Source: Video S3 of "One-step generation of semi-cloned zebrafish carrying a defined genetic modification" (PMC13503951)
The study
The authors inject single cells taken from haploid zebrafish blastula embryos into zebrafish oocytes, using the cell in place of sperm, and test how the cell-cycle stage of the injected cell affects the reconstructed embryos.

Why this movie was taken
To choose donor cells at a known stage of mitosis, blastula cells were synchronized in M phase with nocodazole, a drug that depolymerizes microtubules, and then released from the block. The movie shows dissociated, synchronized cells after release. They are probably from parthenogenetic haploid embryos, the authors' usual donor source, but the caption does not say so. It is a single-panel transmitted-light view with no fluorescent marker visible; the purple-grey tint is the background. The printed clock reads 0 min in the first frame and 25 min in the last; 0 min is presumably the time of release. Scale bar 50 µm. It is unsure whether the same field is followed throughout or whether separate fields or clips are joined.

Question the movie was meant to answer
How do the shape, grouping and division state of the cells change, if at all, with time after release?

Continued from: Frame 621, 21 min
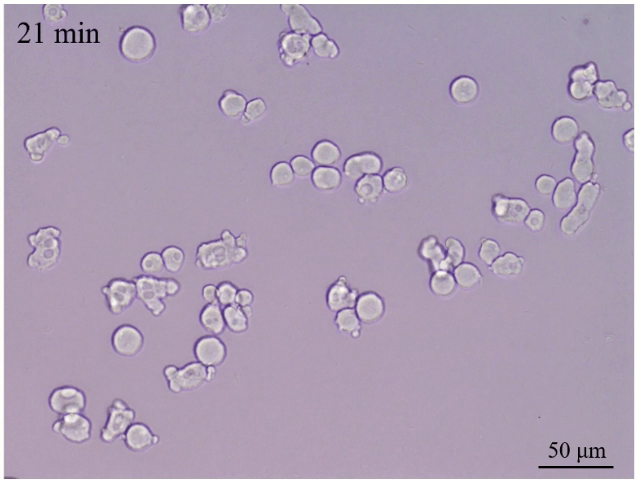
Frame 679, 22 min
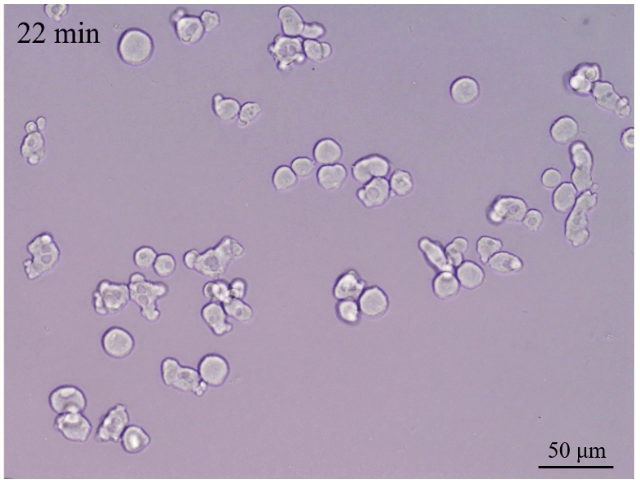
The blastomeres complete no clear new cleavage this minute; cortical remodelling dominates, including in cells that have already divided. In the group left of centre, one lower cell pushes out a cluster of blebs at one end, while its neighbour becomes a smoother oval. A lumpy cell right of centre also smooths into an oval, so this contractility reverses within a minute.

The small pair beside the blebbing nucleus-bearing cells keeps its faint discs even as the two cells shift around each other, which favours re-formed nuclei over a passing surface feature.

Near the right edge, the two elongated bodies bend and lengthen without splitting. The narrowing in the upper one now lies farther along the cell, unlike a fixed actomyosin ring, so travelling cortical constriction or polarized blebbing fits better.

The curved cell above centre remains joined, so its cleavage may be slow or failing. Beside it, a daughter from the division completed at about 13–14 min gains a notch; it separated only about nine minutes ago, so a cortical contraction is likelier than a new furrow. Six large spheres still show no furrow.

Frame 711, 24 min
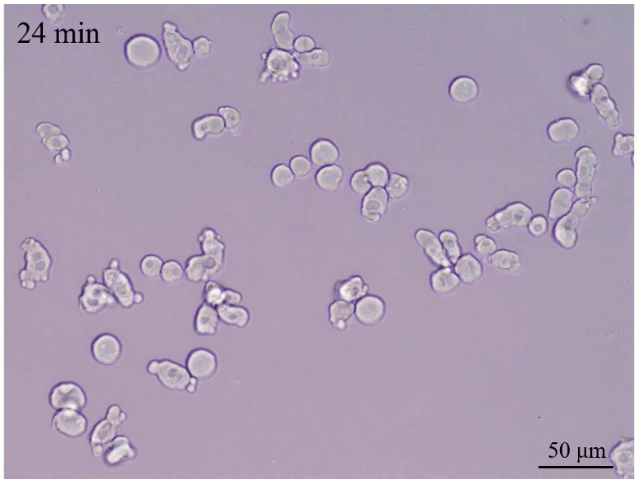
The cleavage I thought might be slow or failing above centre now completes. The curved blastomere's one-sided cleft deepens at 23 min, and by 24 min it is two similar round cells, so its ring was still advancing, if more slowly than in other late dividers. This is the second cell followed from a nucleated, blebbing state at 0 min through rounding to division. The notch in the neighbouring daughter has smoothed away, supporting a brief cortical contraction.

One large sphere near the right edge has become a distinct oval with a slight dent. It may be starting anaphase even this late, but it has no clear furrow; five other large spheres remain round.

Signs of interphase spread among divided cells. Both lower members of the group left of centre now show a faint central disc while their blebs subside or change shape, probably nuclei re-forming. A nearby cell stretches and carries a bleb at each end, resembling anaphase, yet its nucleus-like bodies persist, so interphase blebbing fits better. Low in the field, the undivided elongated cell now shows two nucleus-like bodies, which supports mitotic exit without cleavage. The cell at far left with two nucleus-like bodies still does not divide.

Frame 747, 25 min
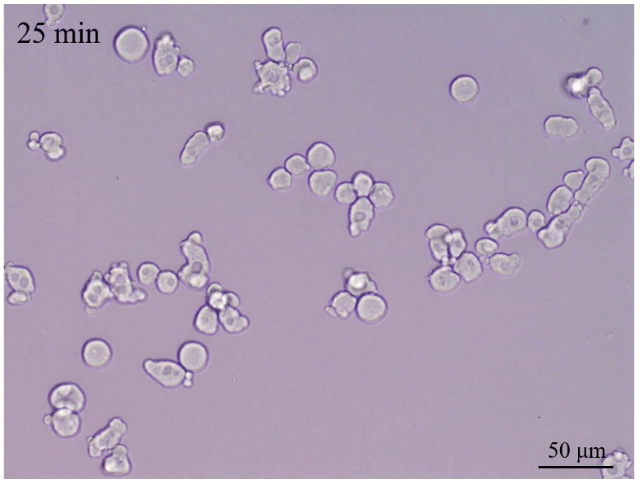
One of the last large spheres now appears to be entering cytokinesis. The blastomere near the right edge that was a slightly dented oval at 24 min has lengthened and narrowed at its middle from both sides, which supports late anaphase followed by ring contraction, though it has not split. Five other large spheres remain round, so they may be still delayed, arrested or not in mitosis.

Several smooth, rounded daughters above centre become angular this minute, probably as the tense mitotic cortex relaxes and interphase-like contractility begins. The left-of-centre cell that had a bleb at each end is now irregularly blebbed with no furrow, favouring interphase blebbing over anaphase. The far-left cell has a smaller rounded part beside it, but both nucleus-like bodies stay in the main part, so a large bleb is likelier than cleavage. The elongated cell low in the field still holds two bodies without a furrow.

Divisions were thus staggered across about 20 minutes, so time after release alone predicts a donor cell's stage poorly. Part of the spread comes from cells that entered mitosis after the clock started, so not all late dividers were released from arrest.

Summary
Dissociated zebrafish blastomeres leave a nocodazole block by presumably rebuilding spindles, segregating chromosomes and contracting an actomyosin ring; only the shape changes are visible here. At 0 min most cells are single smooth spheres, consistent with mitotic arrest, while about a third bleb, several with nucleus-like bodies. The first clear bipolar division pinches at 4 min and is complete by 5 min; a cell at the right edge breaks into three parts at 3–4 min, probably an irregular division. Others follow a few at a time: several between 6 and 14 min, two at 18–19 min, another complete at 24 min, and one with a waist but not yet split at 25 min. Two of the late dividers were blebbing, nucleated cells at 0 min: they rounded up, their nuclei disappeared at about 4 and 6 min, and they began to lengthen or furrow about 13 min later. They therefore entered mitosis after time 0. Other round cells exit differently: one low in the field becomes an elongated, blebbing cell with nucleus-like bodies and never cleaves. From about 19–21 min many divided cells become angular or bleb, and some show faint discs, probably re-forming nuclei. Five large spheres remain round at 25 min.

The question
The movie answers this partly. Shape changes clearly: smooth spheres at 0 min give way to furrowed cells at 6 and 12 min, then to smaller daughters and many angular, blebbing or elongated cells at 18 and 25 min. Grouping also increases, from mostly single cells to pairs and clusters, through division but also through drift and contact. About eleven of the cells that were smooth at 0 min divide by 25 min, starting at 4–5 min and staggered across roughly 20 minutes; five never furrow and a few exit without clear division. Some of the late divisions come from cells newly entering mitosis, so the stagger overstates the variability of release itself. The same cells can be followed from minute to minute, supporting one continuous field sampled once a minute. Without DNA or spindle markers, exact stage and chromosome segregation remain unproven; without an unblocked control, the effect of release itself is untested.

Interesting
1. The two nucleated cells that rounded up took about the same time, some 13 min, from loss of the visible nucleus to anaphase-like lengthening or furrowing. Microtubules therefore probably worked well enough for a fairly regular mitosis, and part of the asynchrony lies in when cells entered it. Moderately sure of the sequence, less of the cause. Test with labelled histone and tubulin, scoring separately cells already in mitosis at washout and cells entering later.

2. Two neighbouring mother cells left of centre each end as three parts (furrows from 10 to 18 min), and one at the right edge is in three parts by 4 min. Multipolar spindles, known to make cells divide into three or more daughters in other systems (PMC7423972), would missegregate chromosomes; pinched-off cytoplasm is the alternative. Low to moderate confidence. Test with centrosome and histone labels and chromosome counts in each part.

3. A featureless sphere low in the field starts to bleb at 12 min, shows nucleus-like bodies by 19 min and two by 24–25 min, and never furrows. This looks like mitotic exit without cleavage, and could explain other blebbing cells with two nuclei, which would be poor haploid donors. The checkpoint that sustains a nocodazole arrest is acquired only at the zebrafish mid-blastula transition (PMC4351100), so a weak checkpoint is one possible cause. Moderately sure of the exit, unsure of the mechanism. Test with DNA and lamin labelling from before the block, then ploidy measurement.

